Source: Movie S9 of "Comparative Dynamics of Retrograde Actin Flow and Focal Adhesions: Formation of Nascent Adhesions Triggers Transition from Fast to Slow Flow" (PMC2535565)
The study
The authors film cultured cells spreading on a substrate and compare the dynamics of focal adhesions (sites linking the actin network to the extracellular matrix) with the retrograde flow of actin, in the lamellipodium (peripheral zone) and the lamellum (between the lamellipodium and the cell body).

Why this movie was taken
To follow adhesions and the cell periphery together in one live cell. It shows a spreading REF-52 rat fibroblast expressing YFP-paxillin, a marker of adhesion sites (yellow); no drug treatment is mentioned. Left panel: YFP-paxillin fluorescence alone. Right panel: the same field, with the fluorescence merged onto enhanced phase contrast (grey), which shows cell morphology and texture without an added actin label. Phase contrast images were taken every 6 s and fluorescence every 18 s, so the yellow signal is refreshed less often than the grey. Total about 10 min. Field of view 12.2 × 16.7 µm. No clock, scale bar or labels are visible in the frames supplied.

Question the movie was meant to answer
How do paxillin-marked adhesions of different sizes and positions behave over time, and how, if at all, do they relate to the structures seen in phase contrast near the cell edge?

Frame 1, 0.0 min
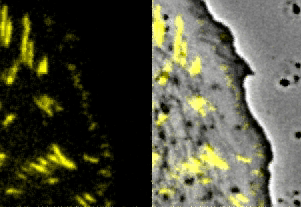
The advancing margin of this fibroblast couples two machines. In the lamellipodium, actin polymerises against the membrane and the network flows rearward. Behind it, in the lamellum, myosin-driven contraction moves actin more slowly. Integrin adhesions, where paxillin is recruited early as a scaffold, tie this moving actin to the matrix. From other cells, small nascent adhesions form under or just behind the lamellipodium, and either disassemble within minutes or grow and elongate under tension. The movie asks whether the adhesions' fate and position relate to peripheral structures that phase contrast reveals by their thickness and density.

The cell already holds both adhesion classes. Large, elongated paxillin plaques sit several micrometres behind the edge in the lamellum, presumably mature and anchoring actin bundles, although actin is not labelled. Nearer the edge, a broken row of small, faint paxillin spots follows the cell outline, along the inner side of the phase-dense rim. That rim is probably the lamellipodium, though the phase halo exaggerates its contrast, so the row may mark the lamellipodium–lamellum boundary. The edge itself is uneven, with one pointed protrusion and oblique dense ridges behind it, possibly ruffles or folds. Whether the edge is advancing, and which spots will mature, one frame cannot tell.

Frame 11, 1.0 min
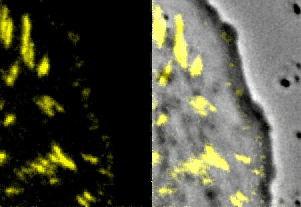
The fibroblast is protruding locally, and its small peripheral adhesions are turning over much faster than its large ones. The pointed protrusion travels along the margin while its tip flattens into a broad shoulder, and the edge below its starting point advances by up to about 1 µm. The lower margin barely moves. Such lateral travel suggests that actin assembly shifts along the edge, or that a small fold is passing along it. The oblique ridges fade by mid-interval.

Within the small paxillin row, the streak beside the protrusion fades, and other spots appear farther along and slightly outward, at the inner border of the dense rim. This favours the row marking the lamellipodium's rear, with new adhesions assembling as that boundary moves, although paxillin alone cannot exclude some sliding.

The large plaques stay fixed, as expected of mature anchors. The final phase image is softer, probably defocused, so the rim's widening and the lost lamellar texture are unreliable.

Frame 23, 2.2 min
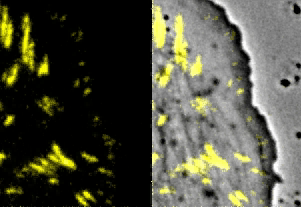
The fibroblast is extending its margin in a wave that runs along the edge, and its small adhesions stay put as the edge leaves them behind. The pointed protrusion is sharp again within 12 s, so its earlier flattening was probably partly defocus. It travels about 3 µm along the margin in a minute, slowing and shrinking at the end. It is probably a small actin-rich ruffle: in a companion film of another spreading REF-52 cell with labelled actin, a similar dark spike is bright in actin.

Behind it, a phase-dense ridge forms parallel to the edge and holds nearly still while the membrane bulges outward. Faint paxillin spots lie along it, so the ridge may be actin compacted where lamellipodial flow meets new adhesions, though a membrane fold could look similar. By the end it is less distinct.

Farther up, two discrete spots that formed at the rim in the first minute persist. The inner one is now about 0.7 µm behind the rim, in the lamellum; the outer one still sits at the rim's inner border. The rim advanced past the inner spot, which argues against sliding.

Most large plaques hold, but the middle one loses its outward-facing tail and about half its starting paxillin, suggesting partial disassembly.

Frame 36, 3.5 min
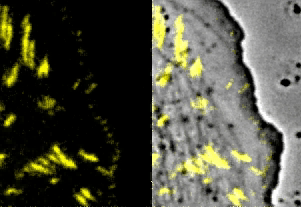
The fibroblast moves its adhesion boundary forward by building a new row of small adhesions. The pointed protrusion collapses into the margin by about 2.8 min, and the edge just above it then pushes out roughly 0.7 µm as a rounded shoulder, probably driven by local actin assembly. Meanwhile the dense ridge stays almost fixed, fades, and is left in the lamellum. Paxillin spots then assemble about half a micrometre farther out, forming a clear chain by 3.3 min along the inner border of the dense rim. This stepwise replacement, with the ridge not moving, suggests new assembly rather than sliding.

A thin dense arc separates from the rim high on the cell by about 3.2 min, running obliquely from the lamellum to the margin. It probably marks a former rear border of the lamellipodium, left as condensed actin when the rim narrowed there.

The two small adhesions, the inner one behind the rim and the outer one at its border, become short oblique streaks, and the outer one joins a neighbour. They may be entering maturation, in which lamellar actin tension elongates adhesions in other cells.

The large plaques persist. The middle one holds at about half its starting paxillin, so its loss has paused.

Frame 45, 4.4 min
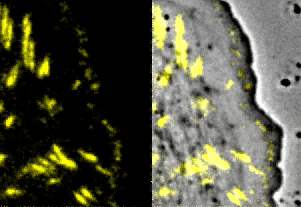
The fibroblast now protrudes along its upper margin, and paxillin adhesions fill in behind the new lamellipodium. An indentation in the edge is filled by about 3.8 min, and this stretch ends up to 0.8 µm farther out, while the shoulder below has almost stalled. By 4.2 min a chain of paxillin spots becomes more continuous and brighter along the inner border of the dense rim. Their appearance in place fits adhesion assembly following local actin-driven advance, although a gap in the fluorescence sampling could hide brief steps.

The two small adhesions behave differently. The inner one holds its position, whereas the outer one loses its inner end by about 4.0 min and keeps a compact outer spot. My earlier suggestion that both were maturing was therefore premature; the outer one is remodelling, probably losing paxillin at its rear. Near the stalled shoulder, a hooked adhesion straightens into a streak aligned with nearby plaques, a better candidate for tension-guided maturation.

The large plaques stay anchored, and the middle one remains diffuse.

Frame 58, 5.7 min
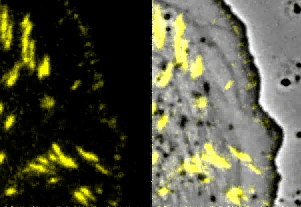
The fibroblast's adhesion boundary catches up with a stalling edge, and its upper lamellum carries a dense arc inward. The upper margin gains only about 0.3 µm, the shoulder tip ends almost where it began, and the edge just below it draws back about 0.3–0.5 µm after 4.8 min. Meanwhile the near-continuous paxillin chain at the shoulder breaks up from about 4.8 min, and discrete spots replace it up to about half a micrometre farther out by 5.4 min. The dense rim narrows there, so the lamellipodium has probably shortened as protrusion lost ground to rearward flow.

The arc that began high on the cell is clear again by 4.8 min. It lengthens down the margin as successive stretches separate from the rim's inner border, and drifts inward at roughly 0.3 µm/min while new paxillin spots stay outward of it. Actin bundles of this shape form at the lamellipodium–lamella interface and flow inward in U2OS cells (PMC4714978), so it is probably condensed actin, although it is not labelled here.

The inner small adhesion stays in place just inward of the arc, while the outer one loosens into the rim's row of spots, suggesting turnover. The streak near the shoulder and the large plaques hold, consistent with stable anchorage.

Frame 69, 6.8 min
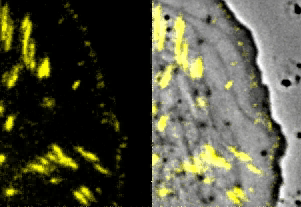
The fibroblast resumes protrusion along its upper margin, and the advance spreads toward the shoulder. A bulge appears high on the margin by 6.1 min and partly withdraws, then the indentation above the shoulder fills, gaining roughly 0.8 µm by 6.8 min. The dense rim widens there, probably as actin assembly lengthens the lamellipodium, while the margin at and below the shoulder tip gains up to 0.6 µm late. Small paxillin spots mostly stay behind the widening rim, and from about 6.4 min a brighter, curved chain forms where the filled indentation meets the shoulder. Again, adhesions appear to follow protrusion.

The arc in the upper lamellum extends down to this chain and drifts inward by about 0.2–0.3 µm, reaching the persistent inner adhesion by about 6.6 min. The adhesion stays put and starts to gain paxillin at about that time. Rearward-moving condensed actin loading an anchored adhesion would fit, but the coincidence does not prove it.

Another small spot, roughly 2 µm farther up, stands on the outward side of the arc. It lies where a spot formed at the rim in the first minute, and is separate from the earlier outer adhesion; I call it the outer remnant. The large plaques remain anchored, with the middle one still losing paxillin.

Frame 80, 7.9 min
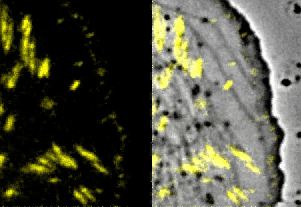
The fibroblast keeps pushing out its upper margin, and the lamellum appears to gain a new piece behind it. That stretch advances up to about 0.8 µm and smooths into a convex front, while the edge at the shoulder draws back by up to 0.4 µm. Small paxillin spots form a row within the rim by 7.2–7.5 min, with phase-dense patches among them. From 7.1 min high on the cell, and by 7.7 min lower down, a second ridge parallel to the edge separates just inside the row. Another separates from the rim behind the shoulder. These may be lamellipodial actin compacting where flow meets adhesions, although membrane folds are not excluded. The row looks faint at 7.9 min, but that whole fluorescence image is dimmer, so this does not show that the spots have gone.

The older arc now crosses the persistent inner adhesion. Its upper part drifts inward by roughly 0.3 µm, but at the adhesion and just beyond it the arc barely moves, so the adhesion may be restraining it. Over the same minute the adhesion roughly doubles its earlier paxillin, as a maturing adhesion would.

The outer remnant also brightens in place, the streak near the shoulder persists, and the large plaques stay anchored, although the middle one is now faint.

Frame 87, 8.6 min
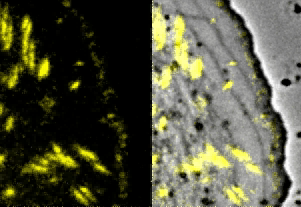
The fibroblast now shifts its protrusion from the upper margin to the shoulder. The upper edge starts drawing back after 8.1 min, losing about 0.5 µm, and its dense rim narrows, probably because retrograde flow now outpaces local actin assembly. The paxillin spots there keep their place while the edge withdraws toward them, as expected of substrate-bound adhesions. Around the shoulder, the margin gains roughly 0.3–0.6 µm and its paxillin chain thickens.

The newer ridge in the upper lamellum drifts inward about 0.2 µm until it touches the outer end of the outer remnant, which stays put. The remnant had begun to brighten well before the ridge arrived, so contact with a ridge cannot be what started its growth. The older arc still crosses the inner adhesion and now runs on behind the shoulder's chain. This fits condensed actin moving rearward and slowed at adhesions, although folds remain possible.

The streak near the shoulder, made of two adhesions lying nearly end to end, dims by about a quarter at their junction but is not cut in two. The large plaques remain anchored, apart from the faded middle one.

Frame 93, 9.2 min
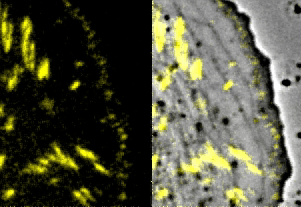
The fibroblast shifts protrusion back to its upper margin, so the retreat there was only a brief pause. That stretch regains up to about 0.8 µm, mostly after 8.9 min, and fills the indentation beside the shoulder. The shoulder itself stops advancing and flattens slightly; below it one part bulges by about 0.6 µm while the lowest margin draws back about 0.5 µm. Lamellipodial actin assembly and retrograde flow therefore probably trade dominance locally, over tens of seconds.

Paxillin along the inner border of the dense rim resolves into a beaded row of discrete spots by 9.0–9.2 min. Around the shoulder these stay nearly in place while the margin changes shape, which fits substrate-bound adhesions rather than cargo of the flow. One small spot left behind the upper rim fades, probably disassembling.

The newer ridge drifts inward by another 0.2 µm and now lies across the outer remnant, whereas the older one has almost stopped and still crosses the inner adhesion. Both ridges have thus slowed or stopped with an adhesion on their path, which is consistent with restraint there. Flow may also simply slow with distance from the edge.

The outer remnant persists, the streak's junction fills in again, and the large plaques stay anchored.

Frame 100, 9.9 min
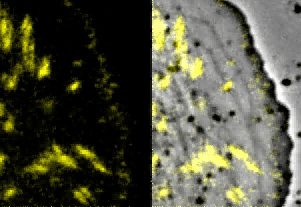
The fibroblast ends the movie with its protrusive zone moving down the margin: the upper edge draws back again by about 0.5 µm, while the indentation above the shoulder fills from about 9.4 min and gains roughly 0.7 µm. The rim behind the bulging shoulder widens by 9.9 min, probably as actin assembly lengthens the lamellipodium there.

Paxillin in the shoulder's beaded row falls by about 40% in the last fluorescence image, while it rises just above, behind the retreating upper edge and beside the filled indentation. A loss of focus or bleaching would not produce opposite changes in neighbouring stretches. Some of the shoulder's nascent adhesions are therefore probably disassembling as the edge leaves them behind, though this rests on one image.

The older ridge hardly shifts where it passes the inner adhesion. The newer one stays put at the outer remnant but drifts inward by about 0.3 µm just below it, and the two converge behind the shoulder. This fits restraint at adhesions without proving it.

The streak near the shoulder is now continuous. Most large plaques have stayed anchored for ten minutes, but the middle one has lost about 70% of its paxillin. The small row has been rebuilt repeatedly at the lamellipodium's rear.

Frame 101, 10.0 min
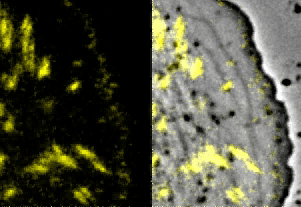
The fibroblast makes only small edge adjustments over this last few-second step. Its upper margin bulges out by roughly 0.3 µm, while the stretch just below draws back slightly, about 0.1–0.2 µm, and the shoulder holds apart from a shallow new notch. Protrusion and withdrawal side by side fit local shifts in the balance between actin assembly and rearward flow, though changes this small are close to frame-to-frame variation.

The paxillin pattern is the same image as before, because fluorescence is refreshed only every third phase frame, so it says nothing new about adhesion turnover.

The two lamellar ridges stay where they were. The inner one runs into the persistent inner adhesion, whereas the outer one passes the outer remnant and continues toward the outward tip of the shoulder streak. Each meeting an adhesion is consistent with condensed actin being held there, but without an actin label, membrane folds remain possible.

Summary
This spreading fibroblast probably moves its margin by actin assembly in the lamellipodium, while paxillin-containing adhesions tie the slower lamellum behind it to the matrix. Net advance was roughly 1.5–2.5 µm in ten minutes, in shifting local bursts. A pointed protrusion travelled along the edge until about 2.8 min, a shoulder then pushed out by 3.5 min, and the upper margin advanced from 6.1 to 7.9 min. Brief withdrawals, as at 8.1–8.6 min, alternated with advance.

Small adhesions kept appearing at the inner border of the dense rim, many fading within minutes as new ones assembled farther out. A few persisted: one, present from about 0.8 min, passed from the rim into the lamellum as the edge moved on, and more than doubled its paxillin while shifting only about 0.2 µm. Most large adhesions held position throughout. From 3.2 min, and clearly from 4.8 min, dense ridges parallel to the edge separated from the rim's inner border and drifted inward, the first at about 0.3 µm/min until 7.5 min and then at about 0.1 µm/min. They are probably condensed actin. Actin and its flow were not imaged here.

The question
The movie answers this partly. It shows clearly that small peripheral adhesions turn over quickly and follow the rim's inner border outward (0.0, 3.5, 6.8 and 10.0 min), whereas large lamellar ones mostly stay fixed. Surviving small adhesions are overtaken by the advancing boundary rather than carried with it.

The link to phase-dense ridges is suggestive. Ridges left the rim where adhesion rows stood, moved inward past the places of rim spots, and nearly stopped where each met a surviving small adhesion: the older at the inner adhesion from about 6.6 min, the newer at the outer remnant from about 9.0 min. In a companion film of another REF-52 cell, similar dense arcs are bright in labelled actin, which favours condensed actin over plain folds. In a companion film of a cell on poly-L-lysine, dense features move steadily inward from the edge, so the slowing seen here may need matrix adhesions. Whether adhesions create or hold the ridges cannot be decided without labelled actin in this cell, and 18 s sampling hides the order of events.

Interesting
1. Two separate adhesions behind the shoulder (3.5 min) lined up by 6.8 min and formed one streak about 3 µm long by 10.0 min, their total paxillin roughly doubling over the movie. They may share an actin bundle under tension. The alignment is clear; the cause is a guess. Labelled actin with acute myosin inhibition would test it.

2. The middle large adhesion lost about 70% of its paxillin, half of it in the first two minutes, while its neighbours held or gained. It may be losing tension or disassembling selectively. The loss is clear, but paxillin could leave while integrin remains; imaging both, with traction force, would tell.

3. The inner adhesion began to brighten as the older ridge reached it (6.6 min), which suggests loading by moving actin. But the outer remnant brightened from about 6.5 min, well before the newer ridge touched it. That spot formed at the rim by 0.5 min, almost vanished around 3 min and returned at the same place, so a site may keep integrins while paxillin comes and goes. Imaging integrin and actin together, over many spots, would separate ridge contact from simple ageing.

